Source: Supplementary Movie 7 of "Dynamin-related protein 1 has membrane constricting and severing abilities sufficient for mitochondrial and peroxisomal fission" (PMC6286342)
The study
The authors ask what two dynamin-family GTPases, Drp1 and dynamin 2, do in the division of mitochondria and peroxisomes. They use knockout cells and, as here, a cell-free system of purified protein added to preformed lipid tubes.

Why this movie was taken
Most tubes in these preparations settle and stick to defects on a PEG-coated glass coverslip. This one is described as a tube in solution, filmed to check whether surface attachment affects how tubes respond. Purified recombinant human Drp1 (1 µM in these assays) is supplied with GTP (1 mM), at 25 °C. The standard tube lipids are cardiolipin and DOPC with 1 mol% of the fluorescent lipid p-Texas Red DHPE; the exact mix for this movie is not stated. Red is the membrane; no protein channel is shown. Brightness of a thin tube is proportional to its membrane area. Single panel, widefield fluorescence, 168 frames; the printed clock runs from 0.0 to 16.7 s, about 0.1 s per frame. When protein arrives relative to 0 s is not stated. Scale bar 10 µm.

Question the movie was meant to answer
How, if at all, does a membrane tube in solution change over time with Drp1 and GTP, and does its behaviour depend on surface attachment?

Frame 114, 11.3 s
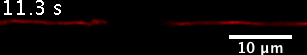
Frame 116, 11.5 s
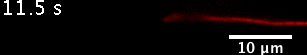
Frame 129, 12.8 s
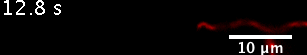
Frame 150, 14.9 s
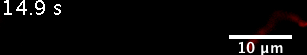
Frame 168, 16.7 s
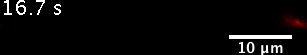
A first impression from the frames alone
The severed tube goes slack but keeps much of its length instead of being pulled back steadily into a reservoir. Seen: after the fast opening at 11.2-11.3 s, the right free end stays within about 1 µm of one place until 12.3 s. It draws back only later, refolds, and shows about 20 µm again at 13.1-13.2 s. Known: a fluid tether joined to a tense lipid reservoir feels a retraction force that does not fall as it shortens, so it should keep shortening quickly. Inference: the recoil released a limited elastic stretch or a brief flow load, and then either no tense reservoir remained or something resisted retraction, such as residual Drp1 assemblies, an osmotically trapped lumen or a blocked anchor. This qualifies the earlier reading of simple stored tension. Defocus hides the true length late in the movie.

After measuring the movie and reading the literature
Cut membrane tube hangs before it draws back
In the one movie of a free-floating membrane tube cut in the presence of Drp1 and GTP, one cut end left the view within a tenth of a second while the other stayed about 23 µm long for a second and then flapped and shortened in view; why it was not pulled back at once is untested.

The deciding tests - a bare tube cut in the same flow, flow off, depth imaging, a protein channel - cannot be run on this file. What follows rests on one tube and one cut, and only one of its two ends shows the behaviour.

A tether joined to a tense lipid reservoir should be reeled in quickly once cut. The first reader noticed that the right-hand piece was not, and inferred that tension was gone or something resisted it.

The first half of the observation holds. The tube is whole at 11.2 s and an 8.6 µm gap is present one frame later. From 11.3 to 12.3 s the right end sits 21.9-23.3 µm from the edge of view. It then folds, reads only 9.7 µm at 12.9 s, and is again 21.9 and 20.5 µm long at 13.1-13.2 s as a continuous line. For nearly 2 s most of it had not been reeled in.

The second half is weaker. Window maxima then run 18, 11, 7, 12, 9, 10 and 5 µm. The dip and rebound speak against smooth retraction; the final 5 µm speaks against much length being kept in view. Defocus makes all of these lower bounds, so true late length is unknown. The reader also left out the other end: about 17 µm of left stump was in view at 11.3 s and gone at 11.4 s. That argues against a uniform coat holding both ends, though flow or defocus could have removed it.

Liquid flow on a loose filament is my best guess, a little under even odds. Methods say reactions are flowed over the templates, debris passes through, and the tip moves outward about 12 µm in 0.2 s, too fast for thermal motion (inference). Against it, I could not measure flow direction or speed, and the intact tube shows no clear pulsing. Slow true retraction, focus drift and coat resistance remain. Coat resistance has precedent in ESCRT-III tubes, but texture growth before the cut is only indirect evidence of Drp1 and partly noise.

Other movies cannot test it. In movies 6 and 8 cut ends mostly stay put, but those tubes are stuck to glass.

The paper uses this movie only to state that tubes in solution are severed; Figs 6 and 7 and the Supplementary text do not follow the cut ends of a tube in solution. The nearest paper, on EHD1, already suggests that a first cut releases tension. What is left is one short time course of a free cut end, with cause undetermined.

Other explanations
1. Slow true retraction to the anchor, seen through defocus (about 0.2). For: visible length falls to about 5 µm by 16.7 s. Against: about 22 µm is seen again 1.8 s after the cut, and readings rise again at 14.8-15.7 s.

2. Drp1 coat or constrictions resist retraction, by lipid friction or a blocked lumen (about 0.12). For: texture contrast on the tube grew from 0.014 to 0.07-0.08 before the cut and stayed at fixed positions; CHMP1B-coated tubes resist being pushed back (PMC9303997). Against: no protein channel; texture growth is partly noise from dimming; the stump bends easily; the left end under the same protein left at once.

3. Out-of-focus swinging alone explains the late shortening, length being kept throughout (about 0.15). For: blur, non-monotonic length. Against: by 16.3-16.7 s no more than about 5 µm is seen in any frame.

4. Stump stuck to glass near the edge, as in movies 6 and 8 (about 0.05). Against: texture registry lost and the whole visible stump moves.

Remaining 0.03: other.

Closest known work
Nearest: PMC6281616 (EHD1, opened at passages). Template tubes cut by EHD1 and ATP; few cuts per tube 'possibly because the first cut led to sudden loss of tension'; freestanding tubes cut faster, perhaps from higher tension. Same: cut tubes in this type of assay, tension lost at a cut. Differs: another protein; cut-end length over time not given in passages read. What is left as new: one time course of a free cut end with Drp1.

PMC9303997 (CHMP1B-IST1, opened at passages): coated tubes resist retraction when pushed. Differs: bead-held, ESCRT-III.

PMC5576516 (BAR scaffold friction, opened at passages): scaffold friction against lipid flow. Differs: pulling, not release.

PMC4956757 (I-BAR, opened at passages): coated tubes are floppy, persistence length about 4 µm. Differs: no cut.

PMC13534707 (Vps1, opened at passages): passages found say nothing on recoil.

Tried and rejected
Flow velocity from debris: most blobs last one frame and displacements contradict in sign. Pulsing flow from motion and brightness of the intact tube: no dominant frequency. Shift of texture after the cut: no consistent lag, so sliding could not be measured, although the method registers the uncut tube. First tip tracking stuck on the scale bar at 12.7 µm; redone with the bar masked. Contour length barely differs from projected length and misses defocused parts, so it is not used as true length. Frame repetition: none. Searches on tether recoil and coated tubes found no measurement of a severed Drp1 tube.

